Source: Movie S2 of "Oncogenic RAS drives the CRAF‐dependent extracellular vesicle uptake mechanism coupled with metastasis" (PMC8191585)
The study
The authors compare how non-transformed epithelial cells and cells transformed by mutant RAS interact with EVs, using cultured cell lines, inhibitors and imaging.

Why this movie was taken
To watch EVs and a living cell together. The cells are RAS3, rat intestinal epithelial cells (IEC18) carrying human V12 HRAS, given EVs labelled with the lipid membrane dye PKH26 for 18 h. Red is PKH26; grey appears to be a transmitted-light image (not stated). Single panel, spinning disk confocal, 63x objective, 37°C. The methods give one image every 5 s for up to 5 min; 61 frames fits about 5 min, but no clock is printed. Scale bar 5 µm. The white arrow marks a place just outside the cell edge.

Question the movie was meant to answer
What happens over time to labelled material outside the cell, and what does the nearby cell edge do?

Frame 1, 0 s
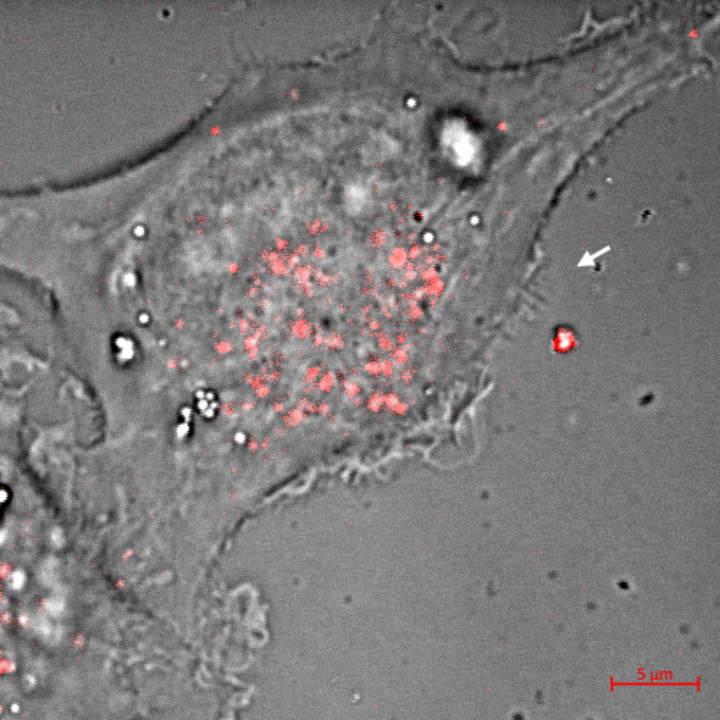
This RAS-transformed intestinal epithelial cell has probably been internalising EVs for hours, and its edge is still equipped to meet more. EVs are membrane-bound particles that cells release and others can capture at the surface, engulf and pass to endosomes and lysosomes. In other cells, oncogenic RAS acts through PI3K and Rac to remodel actin, raising ruffles that can fold over and trap fluid and particles by macropinocytosis. The movie tests whether this edge engages labelled material lying outside it.

After 18 h with EVs, PKH26 is concentrated in many puncta deep in the cell body, with few near the periphery, as expected if cargo has moved inward into late endosomes or lysosomes. No marker confirms those compartments, and PKH26 reports lipid dye, which can outlast the EV or transfer to other membranes. The lower margin carries folded ruffles, while short, thin filopodium-like projections extend from the side near the arrow. Straight bundles, probably actin stress fibres, run into the cell's long extension. A PKH26-positive body lies about 3 µm beyond the edge with no visible contact. At over 1 µm across, it is too large for a single small EV; it could be an EV cluster, a large EV or a dye aggregate.

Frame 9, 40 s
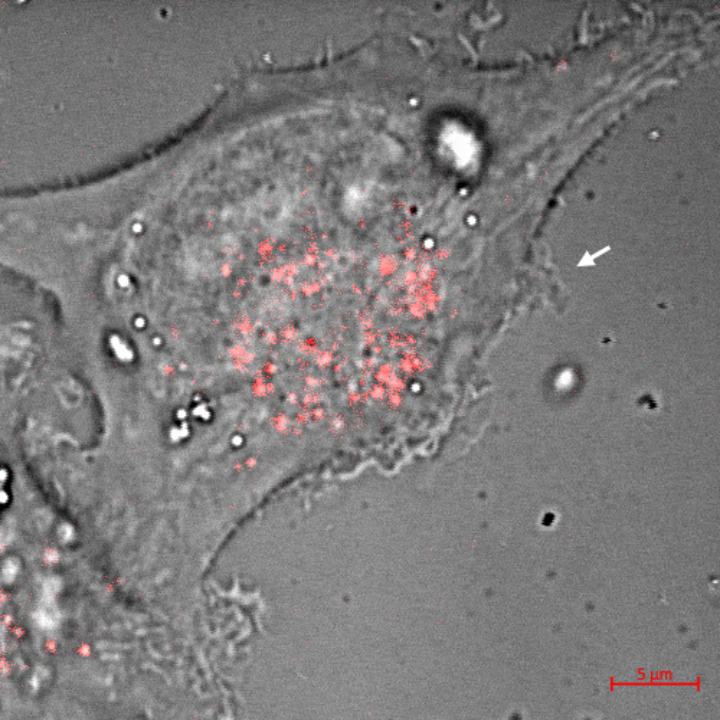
The cell edge beside the arrow pushes out within seconds, but it has not captured the labelled body. The thin projections there give way to an irregular, folded protrusion reaching about 1-2 µm farther out. The lower ruffles draw in their broad loops by 30-35 s, and a new thin sheet spreads from the same margin at 40 s. This pace fits rapid actin assembly and disassembly, probably driven by Rac signalling downstream of RAS. Because ruffles are remodelling elsewhere too, the local extension need not be a response to the EV material.

The PKH26-positive body leaves its place by 5 s. Blurred rings then appear beside the protrusion and farther away, and by 40 s a similar refractile body lies clear of the edge without PKH26 signal. If it is the same body, it is probably drifting freely through the medium, with its dye outside the confocal plane; dye loss or a different particle remains possible.

Inside, PKH26 puncta shift slightly but stay clustered, consistent with short-range movement of endosomes or lysosomes rather than new uptake.

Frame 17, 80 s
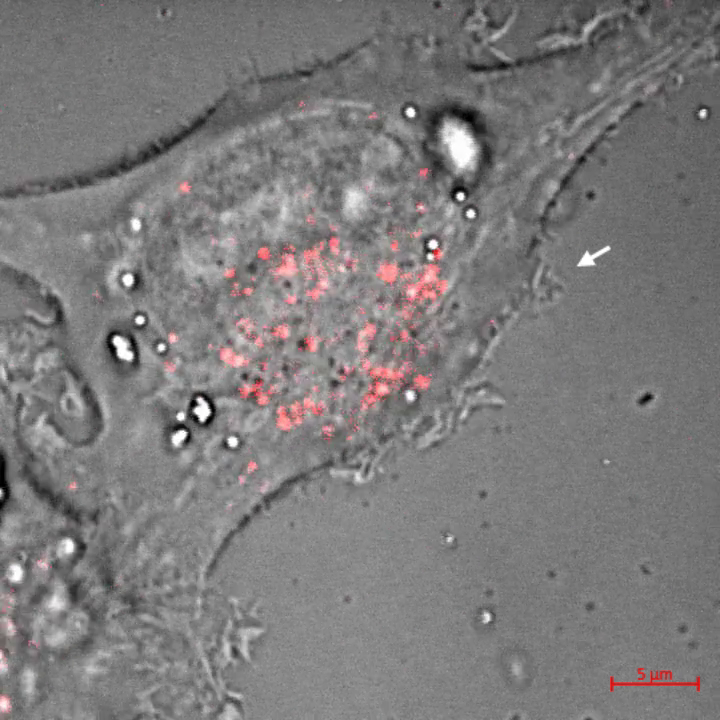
The cell keeps remodelling its edge but still does not capture the labelled body. PKH26 signal returns weakly at 45 s, is strong at 50-60 s, is lost at 65 s as the body blurs, and returns at 70-75 s about 1-2 µm from the protrusion by the arrow. By 80 s the body has left that spot. This coupling of dye to focus favours the earlier view that the body moves through the confocal plane, and argues against dye loss. Its roughly 5 µm shift between 60 and 75 s fits Brownian motion of a micrometre-sized particle, perhaps with flow. Its two-lobed shape at 55 s suggests an EV cluster or dye aggregate.

The arrow-side protrusion folds and shortens somewhat, while the lower ruffle extends as a long sheet by 55 s, then breaks into short folds, probably through actin turnover. No ruffle visibly closes around the body. Internal PKH26 puncta jostle locally, giving no evidence of new uptake.

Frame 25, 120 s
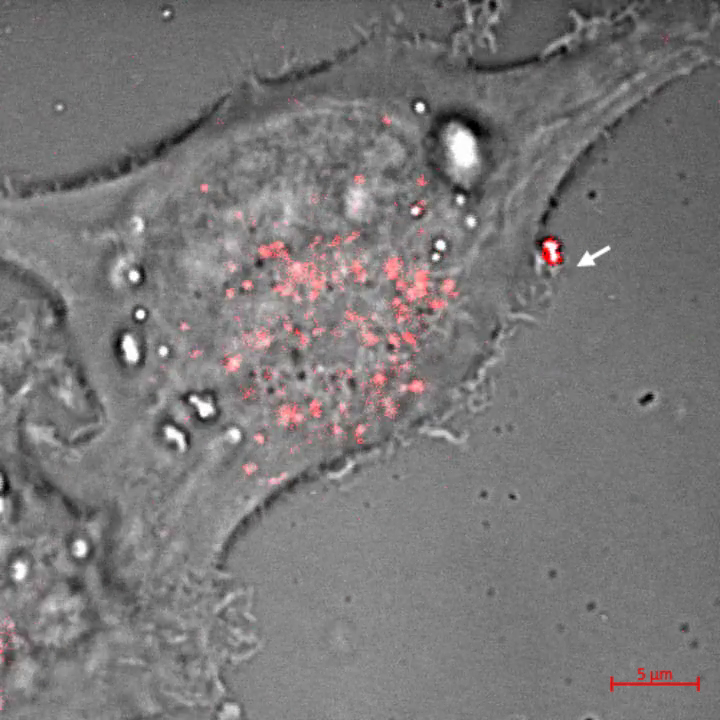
The labelled body now meets the cell and probably binds to its surface, after a first encounter that did not hold. At 90 s it lies in focus, with strong PKH26 signal, against the thin projections beside the arrow. By 95 s it is about 2.4 µm away, just beyond the tip of a longer projection, and at 100-105 s it blurs and loses signal. By 110 s a refractile body without PKH26 signal is back at the edge, and at 115-120 s it stays there in focus with signal restored. After shifts of micrometres within seconds, this arrest suggests adhesion, although the release after 90 s shows that a touch alone need not hold, and so few frames cannot exclude another brief collision.

The cell has thin projections here from 85-90 s; one lengthens by 95 s and branches by 105 s, so they could have snagged the returning body. In other cells, EVs bind to filopodia and surf along them before entering (PMC12803517), with integrins or heparan sulphate proteoglycans among the possible receptors. The body remains outside the margin, so this is contact, not uptake. Lower ruffles keep remodelling, and internal PKH26 puncta only jostle and regroup.

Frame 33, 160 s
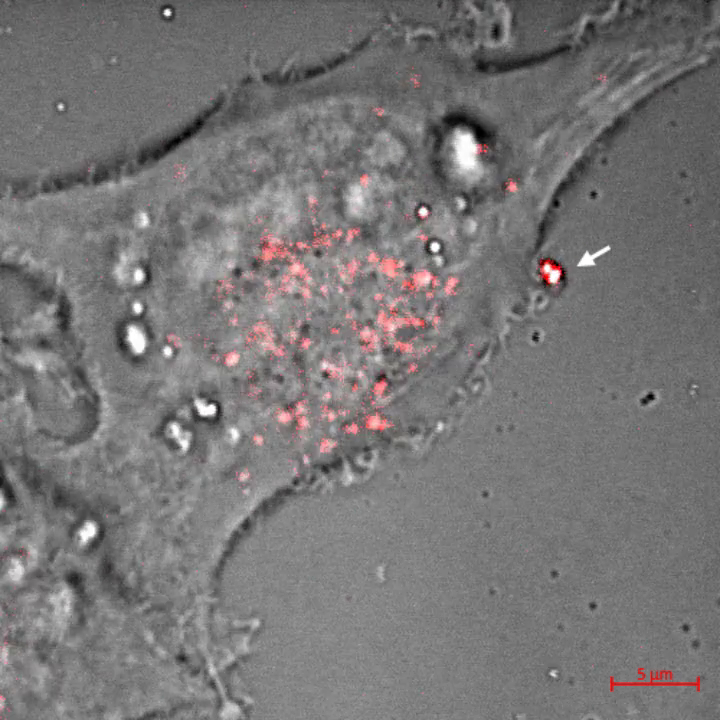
The labelled body stays attached to the cell surface, which makes a brief collision unlikely and strengthens the case for adhesion. It remains in focus and PKH26-positive against the margin, but its hold is loose at first. At 130 s it swings out by about 0.5 µm, and by 135 s it has settled roughly 0.8 µm farther along the edge toward the ruffled region, its two lobes turning as it goes. After that it creeps only about 0.4 µm in 25 s. This fits a body tethered at one or a few points, which then gains more contacts or a shorter tether; membrane shifted by actin flow could carry the later creep, although rolling on a loose attachment is possible. Small folds curl beside the body by 160 s, but none visibly encloses it, so the cell has bound it without visibly internalising it.

The long lower projection shortens into low folds by 155-160 s, consistent with continuing actin turnover across the margin. A few PKH26 puncta appear around the base of the long extension from 150 s. They are probably endosomes moving through the focal plane; nothing links them to the attached body, whose signal remains outside.

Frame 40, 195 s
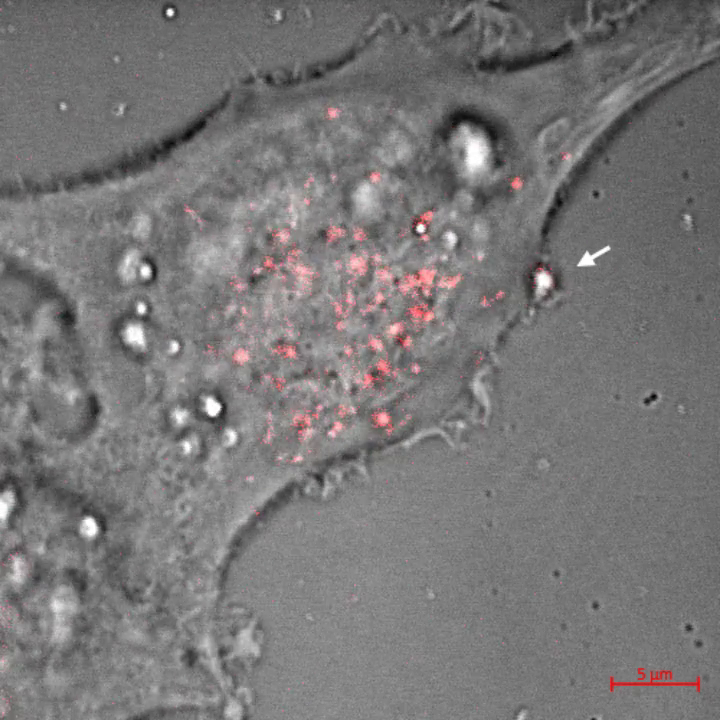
The cell keeps hold of the labelled body for another 35 s, now more than a minute after contact, so stable adhesion is the best reading. The body creeps only about 0.5-1 µm along and toward the margin, as expected if it is tethered to membrane drawn by actin flow. Short folds remain beside it, but none visibly closes over it. Its PKH26 signal is strong through 190 s, then fades mostly to one rim at 195 s while the body stays refractile. A slight tilt or shift out of the confocal plane is likelier than dye transfer or uptake.

The lower ruffle extends again into a long, thin sheet by 180-185 s and buckles into upright folds by 195 s, repeating the earlier cycle away from the body. This supports constitutive RAS-associated ruffling rather than a local response. A few small PKH26 puncta appear between the central cluster and the attachment site, probably moving endosomes; no track connects them to the body.

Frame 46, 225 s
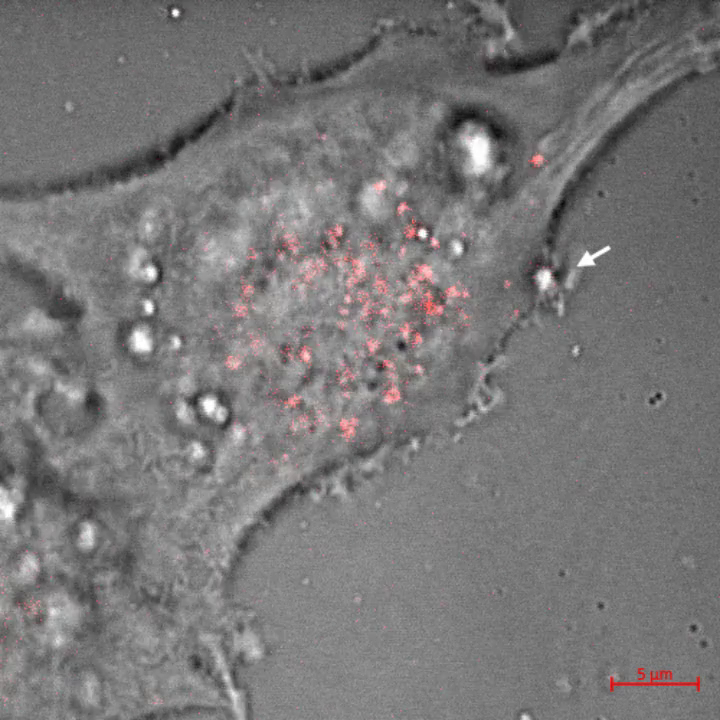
The cell keeps the labelled body firmly bound, and its edge is now growing around it. The slow creep has nearly stopped, suggesting a more secure attachment or less pull from the membrane. A thin projection grows out from beside the body from 205 s, and by 225 s thin folds rise there and reach about 1-1.5 µm beyond it. They could be the start of a cup that engulfs it, but ruffling is constant here, and this one plane shows no closure.

PKH26 signal fades from the body and is essentially gone by 225 s, although the body stays refractile at the margin. It looks much as it did at 40 and 110 s, when dye was absent but soon returned, and marks on the coverslip and the nuclear outline lose contrast too, so the focal plane is probably slipping off the dye. Bleaching may add to this, but the fade is not evidence of uptake or dye transfer.

The lower ruffle collapses into short folds. One PKH26 punctum travels roughly 1.5 µm into the long extension, mostly after 210 s, probably an endosome carried outward along microtubules, while the central puncta only jostle.

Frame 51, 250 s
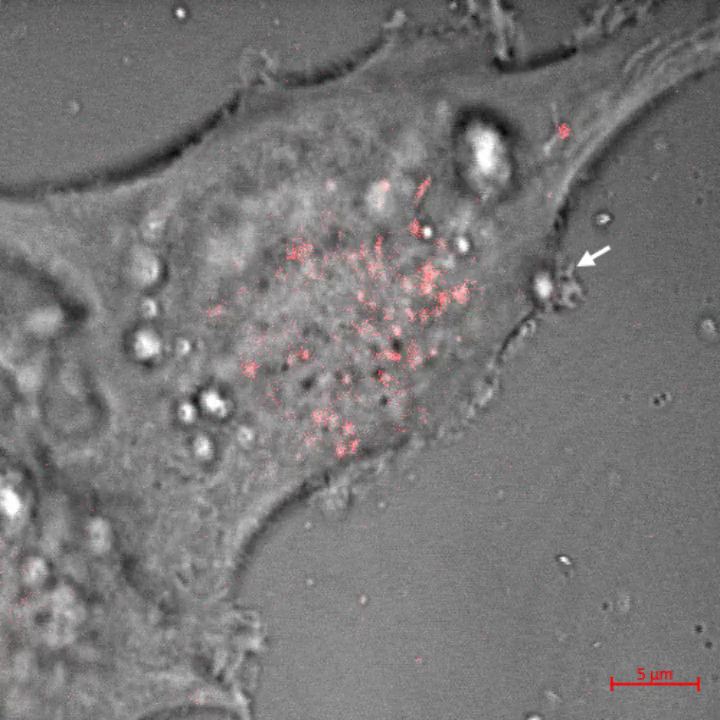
The cell holds the body while folds grow around it, but it does not visibly draw it in. Thin folds lengthen and curl outside the body, keeping an engulfing cup possible. The body itself slides about 0.6-0.7 µm along the edge, mostly between 230 and 240 s, with little or no inward movement. One plane cannot show whether membrane has closed around it or the body simply lies at the outer surface. A faint PKH26 rim lingers at 230-235 s and is then gone, while the focal plane keeps drifting, so dye can no longer report uptake.

Internal cargo is more active than earlier jostling suggested. The punctum in the long extension travels about 2.5-3 µm outward by 245 s, then steps back roughly 0.7 µm, consistent with opposing kinesin and dynein pulls on microtubules. Near the edge of the central cluster, a thin PKH26-positive tubule about 1.5 µm long forms by 240 s and is still there at 250 s. It is probably a tubule drawn from an endosome or lysosome, which in other cells sorts membrane for recycling. The lower margin keeps ruffling, now with short folds.

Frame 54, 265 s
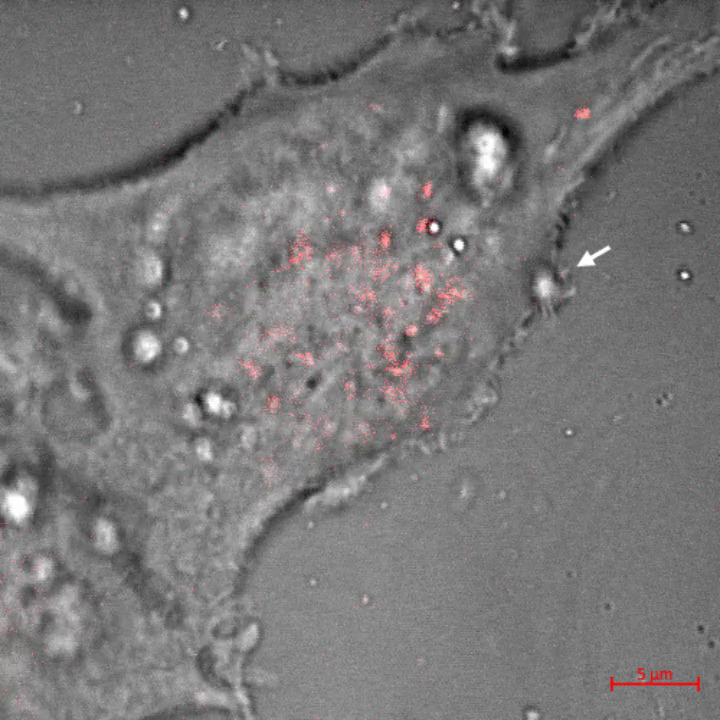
The cell still holds the labelled body, but engulfment has not visibly advanced. The body stays within about 0.2 µm of its place, while the folds beyond it stay curled through 260 s and then shrink to short spikes by 265 s. That weakens the case for a growing cup: these folds may simply be ruffles turning over, although a cup closing above or below this plane would look similar. PKH26 has not clearly returned to the body.

The punctum in the long extension pauses until 260 s, then runs about 1.5 µm outward in 5 s, a pace that fits renewed kinesin-driven transport. The PKH26-positive tubule is short-lived: by 255 s only a compact punctum remains there, through retraction, fission or tilting out of focus.

The lower ruffle spreads again into a sheet, and membrane near the neighbouring cell rounds into loops by 260-265 s. Such loops can become macropinosomes, but none is seen to seal.

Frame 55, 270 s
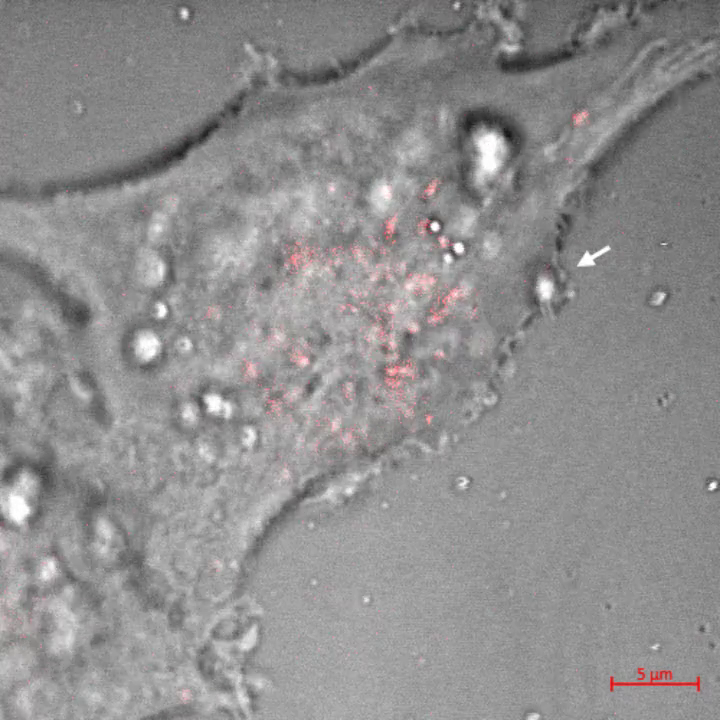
The cell keeps the body bound without visible progress toward engulfment. Over these 5 s the body stays within about 0.2 µm of its place, still refractile and with no clear PKH26 signal, while the short spikes beyond it thin further and a couple of fine projections remain at its base. This continues to favour a tethered body among ruffles that are turning over, although a cup above or below this plane cannot be excluded.

Near the neighbouring cell, the rounded membrane loop persists and widens to an oval roughly 1.6 by 1.1 µm with a brighter fold on its outer side. It could be a circular ruffle or a forming macropinosome; one plane cannot show whether it is open or sealed. The margin below the body becomes more scalloped, in keeping with the same rapid actin turnover.

In the long extension, the PKH26 punctum stops after its run and slips back only about 0.3 µm, as motor-driven endosomes often do between runs. Another small punctum appears between refractile granules, possibly lipid droplets, probably by moving into focus.

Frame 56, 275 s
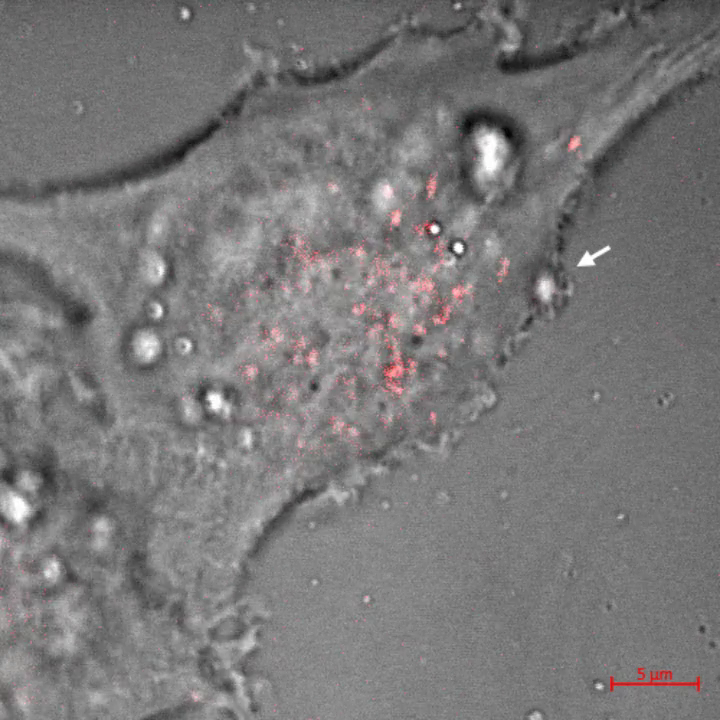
The cell reverses its cargo transport in the long extension while the labelled body outside stays tethered. The PKH26 punctum that had been running outward travels about 1.5 µm back toward the cell body in 5 s. At about 0.3 µm/s or more, this is too fast and too far to be the small slip of the last interval. It fits a dynein-driven run and strengthens the view of an endosome or lysosome carried in both directions along microtubules.

The bound body does not move measurably and still shows no clear PKH26 signal. The thinned spikes beyond it thicken into a short curled fold again, so this membrane rises and falls repeatedly, more like ruffle turnover than steady cup closure, though closure out of plane remains possible.

An elongated PKH26 punctum appears about 2.5-3 µm inside the margin from the body. It could have moved out from the central cluster or into focus; no track links it to the body, so it is not evidence of uptake.

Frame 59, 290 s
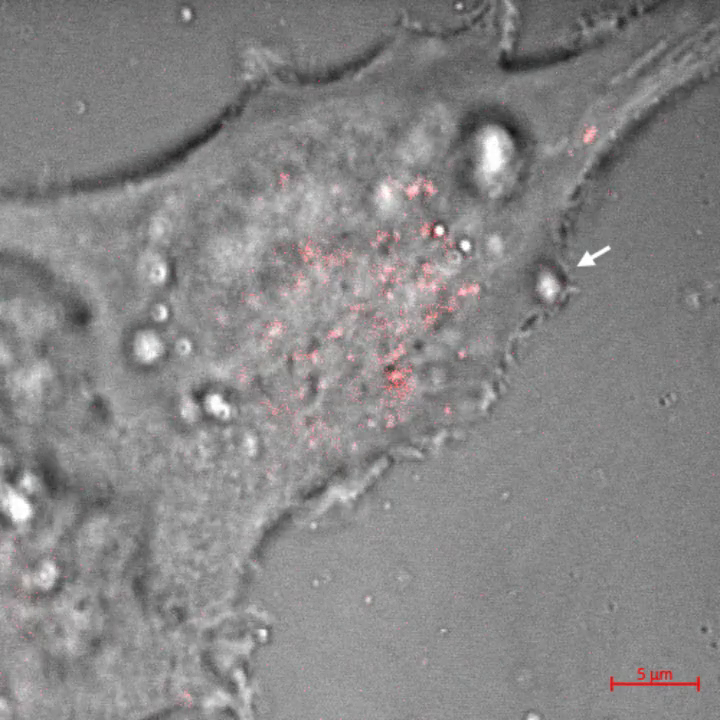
The cell still holds the labelled body at its surface without visibly engulfing it. Once small cell drift is allowed for, the body stays put and shows no clear PKH26 signal. The curled fold beyond it shrinks again to short spikes by 290 s, further favouring cycling ruffles over steady cup closure. The lower margin spreads its short folds into a longer sheet, continuing RAS-associated ruffling away from the body. The oval loop near the neighbouring cell loses its clear outline from 280 s, with no sealed macropinosome visible, as expected if it was a ruffle that flattened, although it may have left focus.

In the long extension, the PKH26 punctum reverses once more, running about 2 µm outward by 285 s and then about 1 µm back, as if kinesin and dynein alternate control of one endosome. Deeper inside, two puncta lie side by side from 280 s onward. One probably moved about 2 µm to meet the other, which would fit endosome docking, but an elongated compartment dividing is possible. The punctum inside the margin near the body is gone by 280 s, so it was probably just crossing focus.

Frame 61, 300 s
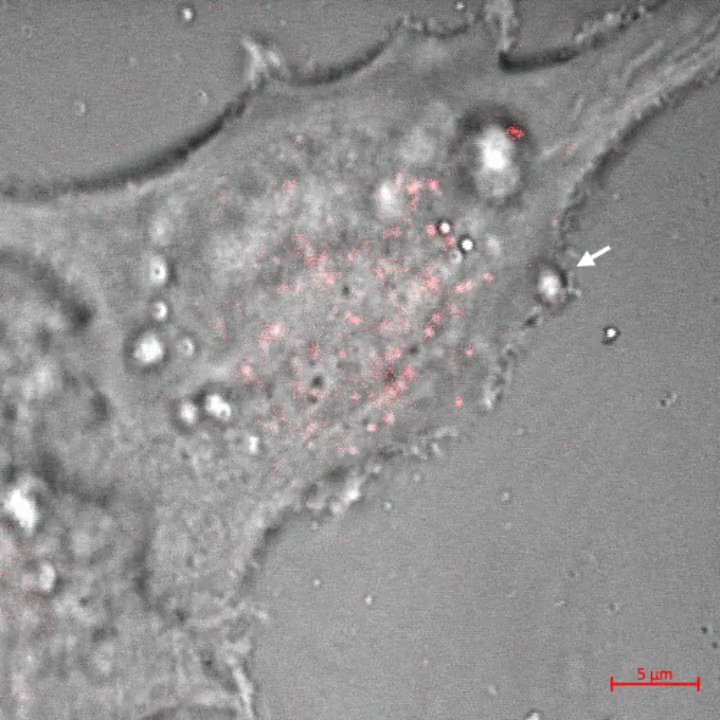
The cell ends the movie still holding the labelled body at its surface, without visible engulfment. The body stays within about 0.2 µm of its place and shows no clear PKH26 signal, while the spikes beyond it rise again into a short, thin fold and the lower sheet crumples into irregular folds by 300 s. Adhesion among cycling ruffles therefore remains the best reading; uptake is unproven. A refractile particle that comes into focus about 4 µm away also lacks PKH26, so not every free particle carries detectable dye.

The PKH26 punctum in the long extension moves about 1 µm farther toward the cell body by 295 s, still at a pace that fits dynein. At 300 s only a faint trace remains on its path, and a punctum with about twice the signal sits beside the large refractile granule, some 3.8 µm away. A single run would need nearly 0.8 µm/s and a sharp turn off the line the punctum had been following. Other puncta have appeared beside this granule before, so a second endosome coming into focus is at least as likely. The paired puncta deeper inside stay close without merging, so any docking has not led to visible fusion.

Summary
This RAS-transformed cell keeps remodelling its edge while it holds material probably captured earlier. PKH26 fills many deep puncta, probably endosomes or lysosomes, although no marker confirms this. In other cells, oncogenic RAS drives ruffling through PI3K and Rac, and mutant K-RAS cells with intense macropinocytosis take up more exosomes than cells with wild-type K-RAS (PMC4453128). Here, ruffles extend and collapse within seconds all along the margin, including far from the labelled body.

The body, over 1 µm across and so probably an EV cluster, large EV or dye aggregate, drifts freely at first. It touches thin projections at the edge at 90 s, leaves by 95 s, returns by 110-115 s and then stays for three minutes, loosely until about 135 s and more firmly afterwards, as expected of adhesion. Its PKH26 signal drops sharply at 195 s and is gone by 240 s while the focal plane drifts. Folds rise and fall beside it from 205 s, but none is seen to close. Inside, most puncta only jostle, while one travels back and forth in the long extension.

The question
The movie answers this partly. Contact is clear: the labelled body is free at 0 s, touches and leaves at 90-95 s, meets the margin again by 110-115 s and is still there at 300 s. Its arrest after micrometre-scale wandering makes adhesion the best reading. The cell edge ruffles and projects around it, but because ruffling is just as active elsewhere, a response to the body is unproven. Active capture by the projections present from 85-90 s is plausible, but not shown, and the first touch did not hold.

Uptake is unresolved. Folds lie beyond the body at 225-260 s and again at 275 and 300 s, but the body moves along the edge rather than visibly inward. One plane cannot separate a closed cup from a body lying on or beneath a ruffle, and the dye is no longer there to follow.

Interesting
1. The bound body moves about 2.3 µm, mostly along the edge, between 120 and 300 s, after allowing for field drift. The motion is episodic: a swing at 130-135 s, a slow creep to 195 s and a slide at 230-240 s. A loosely tethered body shifted by ruffles or actin flow would behave so. Confidence is moderate. Labelled actin, Arp2/3 or myosin II inhibitors, and inert beads of the same size would test this.

2. The body loses PKH26 signal while remaining refractile. Focus drift is the likeliest main cause: marks on the coverslip fade and reverse contrast by about 240 s, the nucleus blurs, and the body had looked the same, without dye, at 40 and 110 s before its signal returned. Some bleaching is likely too, but it would not remove about three-quarters of the signal in one 5 s step at 195 s. Confidence in the loss is high, in focus as its main cause moderate. Focus-locked z-stacks, unexposed controls and a second, protein-based EV label would test this.

3. A PKH26 punctum in the long extension reverses repeatedly, running 1-2 µm at a time, as expected of an endosome carried by opposing motors. At 300 s a brighter punctum appears beside a large refractile granule 3.8 µm away, but it may be a different endosome. Confidence is moderate for transport, low for any meeting. Faster imaging, Rab7 or LAMP1 with a droplet dye, and nocodazole would test it.

